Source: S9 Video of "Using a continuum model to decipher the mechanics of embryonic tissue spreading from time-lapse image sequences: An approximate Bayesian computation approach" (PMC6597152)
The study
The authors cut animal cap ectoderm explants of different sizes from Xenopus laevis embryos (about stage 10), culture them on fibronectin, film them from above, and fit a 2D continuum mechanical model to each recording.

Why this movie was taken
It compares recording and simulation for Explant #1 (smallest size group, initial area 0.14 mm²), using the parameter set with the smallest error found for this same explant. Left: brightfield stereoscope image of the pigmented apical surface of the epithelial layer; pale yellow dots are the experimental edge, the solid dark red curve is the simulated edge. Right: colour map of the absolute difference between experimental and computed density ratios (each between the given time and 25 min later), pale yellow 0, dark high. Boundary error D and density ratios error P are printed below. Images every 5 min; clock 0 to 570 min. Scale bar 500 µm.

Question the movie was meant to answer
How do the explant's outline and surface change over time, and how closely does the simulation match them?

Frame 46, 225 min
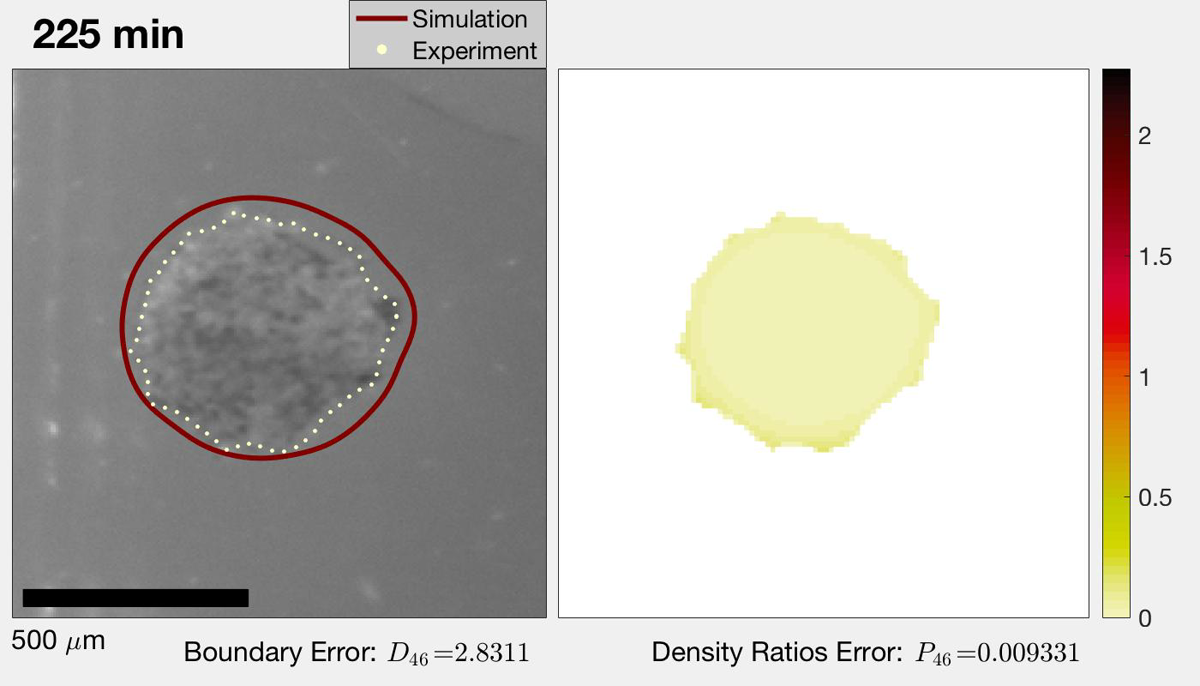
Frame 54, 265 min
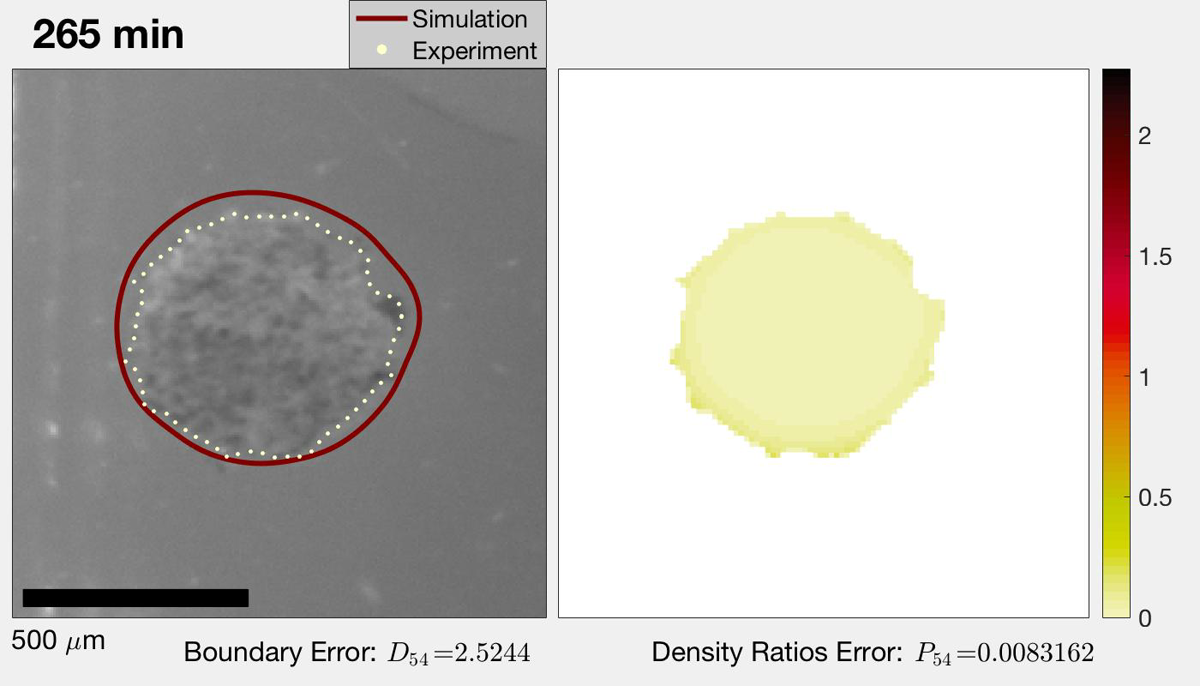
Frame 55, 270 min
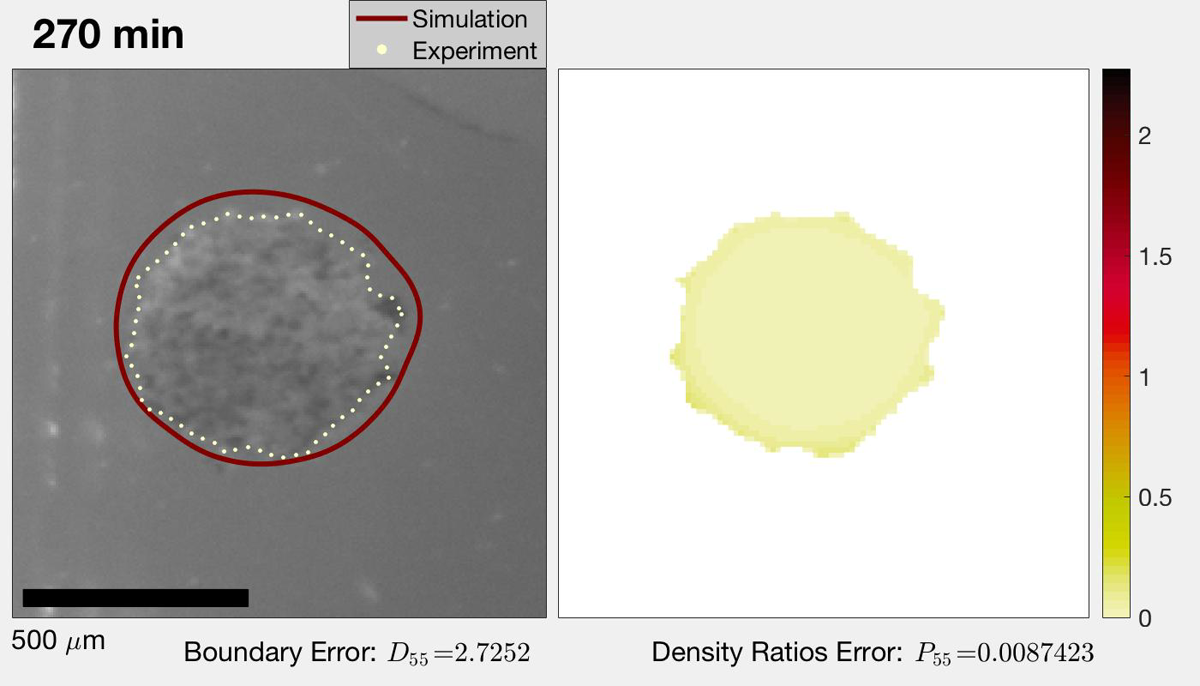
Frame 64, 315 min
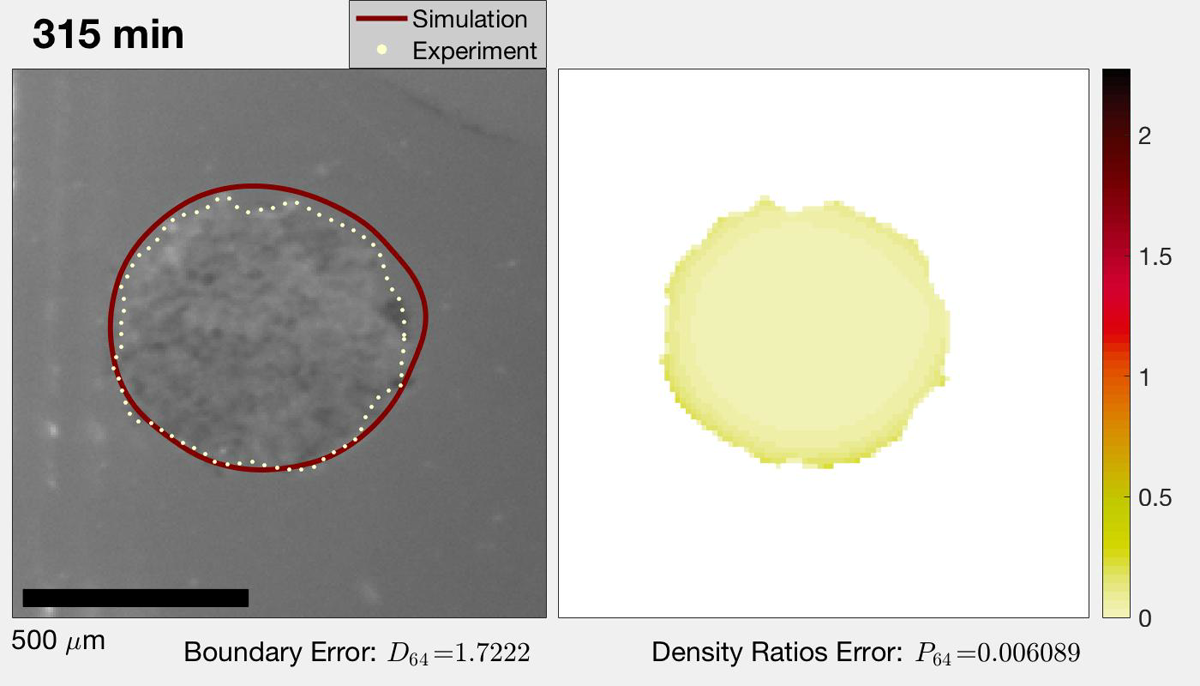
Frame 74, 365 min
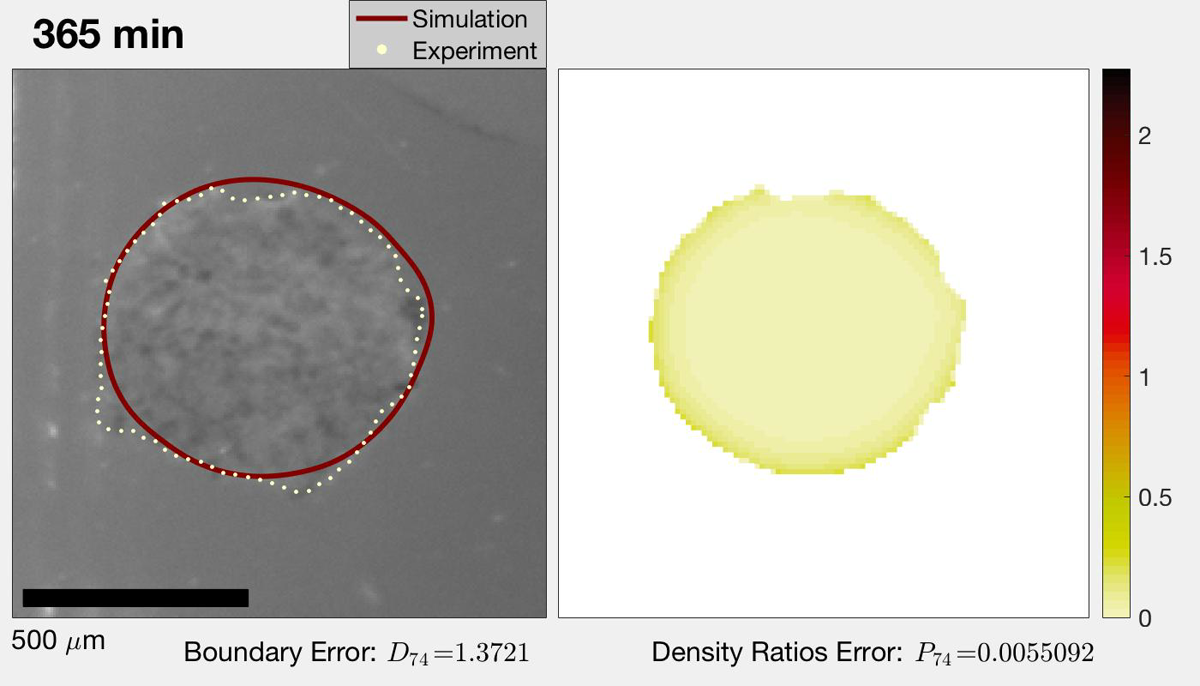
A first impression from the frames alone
Spreading rate rises about fourfold in mid-movie, as if the tissue changes mechanical state. Frames: mean radius grows about 10 µm/h from 75 to 225 min, then about 40 µm/h by 315 min. The interior pigment pattern speeds up with the outline, so this is not only a tracing effect. The simulated edge stays near 17 µm/h, so one fixed parameter set leads first and lags later. Established: deep ectoderm cells intercalate radially during gastrula epiboly. Inference: a developmental switch (intercalation, softening) or a recruitment threshold, in which enough of the rim gains grip, could each produce a late onset. The recording dims between 265 and 270 min, so a disturbance is a confound, although the speed-up had begun before that.

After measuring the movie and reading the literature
Frog skin explant speeds up spreading midway
After a brisk first hour the smallest frog-ectoderm explant slowed for about three hours, then its edge spread three to four times faster from about 4 h; explants filmed beside it also quickened, less and mostly later, so a biological switch cannot be told from culture or recording conditions.

The cause is untested: the film lacks each explant's exact age, dish temperature, cell layers and traction. What is seen is a change of speed.

The reader's numbers hold for this one explant. I re-digitised its edge in every frame. The radius grows 26 µm/h in the first 75 minutes, 10 µm/h from 75 to 225 min, then 24 and 41 µm/h, settling at 31-36, while the model edge keeps to 17-19 over most of the film. A piecewise fit breaks at 4.0 h. "Fourfold" is measured from a slow spell; against the first 75 minutes the peak is only 1.6x.

Tracing alone does not make it. Pigment registration of the inner explant, checked on synthetic dilations, rises from 0.061 to 0.186 per hour. This trace is noisy, and before the recording dims it only regains its 1.25-2.5 h level. All eight rim sectors quicken, seven before the dimming.

The dimming matters. The same frame darkens in five films, whose small lamp fluctuations correlate (0.65-0.99) but not with #14. I infer that these five were filmed together, as the multi-position stage in Methods allows. The edge of #1 changes too early to be triggered by it: pre-dimming frames alone break at 3.9 h, 10 to 28 µm/h. Yet in all five films the interior rate rises 1.4-1.7x from 3.75-4.3 h to 5.25-6.1 h, so a shared contribution, environmental or of common age, stays open.

Other edges quicken at other times: within the session about 5.25, 5.25 and 6.25 h, and not clearly in #8. Test A's break is mixed with a tracing jump. Explant #14, in another session, stalls and then bursts from 10 to 54 µm/h at about 2.1 h with no lamp step, and Fig 1C shows Test C pausing with it. So 4 of 5 other films have a slow-to-fast edge, none fourfold at 4 h, and onset is not ordered by size.

I favour a lag in attachment or basal traction plus a session-wide component (about 40%, inferred). A developmental switch and a session-wide change each keep about 25%. Intercalation and softening cannot be seen from above.

The source paper plots the bend in Fig 1C and its consequence in S3 Fig, reduces each curve to one slope, and proposes time-varying parameters as future work. Nothing else that I found described it. The kinetics are sound and already in print as a curve; the mechanical switch is unproven.

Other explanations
1. Developmental switch (intercalation, softening, traction onset): about 25%. For: interior dilates faster, whole rim involved, 5 of 5 same-session interiors rise in one interval. Against: edge breaks in the session differ by over 2 h, 1 of 4 neighbours has none, #14 bursts at 2.1 h. Age offsets could explain this; stage is given only as approximately 10.
2. Session-wide change (lamp, temperature, handling): about 25%. For: the frame 54->55 dimming is in 5 of 5 same-session films (-6.3 to -7.7 levels), with a brightening at frame 53; the 5 of 5 interior rises follow it; A and #17 break soon after. Against: the edge of #1 breaks at 3.9 h on pre-drop frames alone, and #14 bursts with no lamp step. A drift that began earlier than the dimming, such as warming, is not excluded.
3. Tracing or scaling artefact: about 5%. Edge errors exist: A drops 367.8 to 358.5 µm at frames 58->59, #8 jumps up, #1 gains a lower-left spike. But the interior of #1 triples from its trough.
4. Rim recruitment threshold: about 5%. 7 of 8 sectors had risen before 4.42 h, against slow point-by-point recruitment; not tested at cell level.

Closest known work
Nearest: PMC6597152 (source, opened): the same explant, with the bend plotted in Fig 1C. Left as new here: onset time with uncertainty, the interior rate, and the identification of films sharing a session.
PMC4865533 (Szabó 2016, opened by keyword passages): same tissue; radial intercalation is tissue autonomous and required for spreading. The passages seen show no mid-culture speed-up on fibronectin.
PMC4002435 (opened by keyword passages): temperature alters Xenopus morphogenesis and actin contraction in caps on fibronectin; makes temperature a fair confound, does not report spreading kinetics in the passages seen.
Others from checks were seen only as titles and abstract openings. Search limited to open PMC.

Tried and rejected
First dot detector picked up the red curve halo and was replaced. Stage jump or refocus at the dimming: rejected. Purely edge-tracing cause: rejected. Lamp drop as sole trigger of the #1 edge: disfavoured; as a contributor to the interior rise: not rejected. One shared edge onset time in the session: rejected, although interiors rise in the same interval. Size ordering: not seen. Not done: interior registration and break bootstrap for #14; the Test C and D films; the Dryad data; any test of cause.

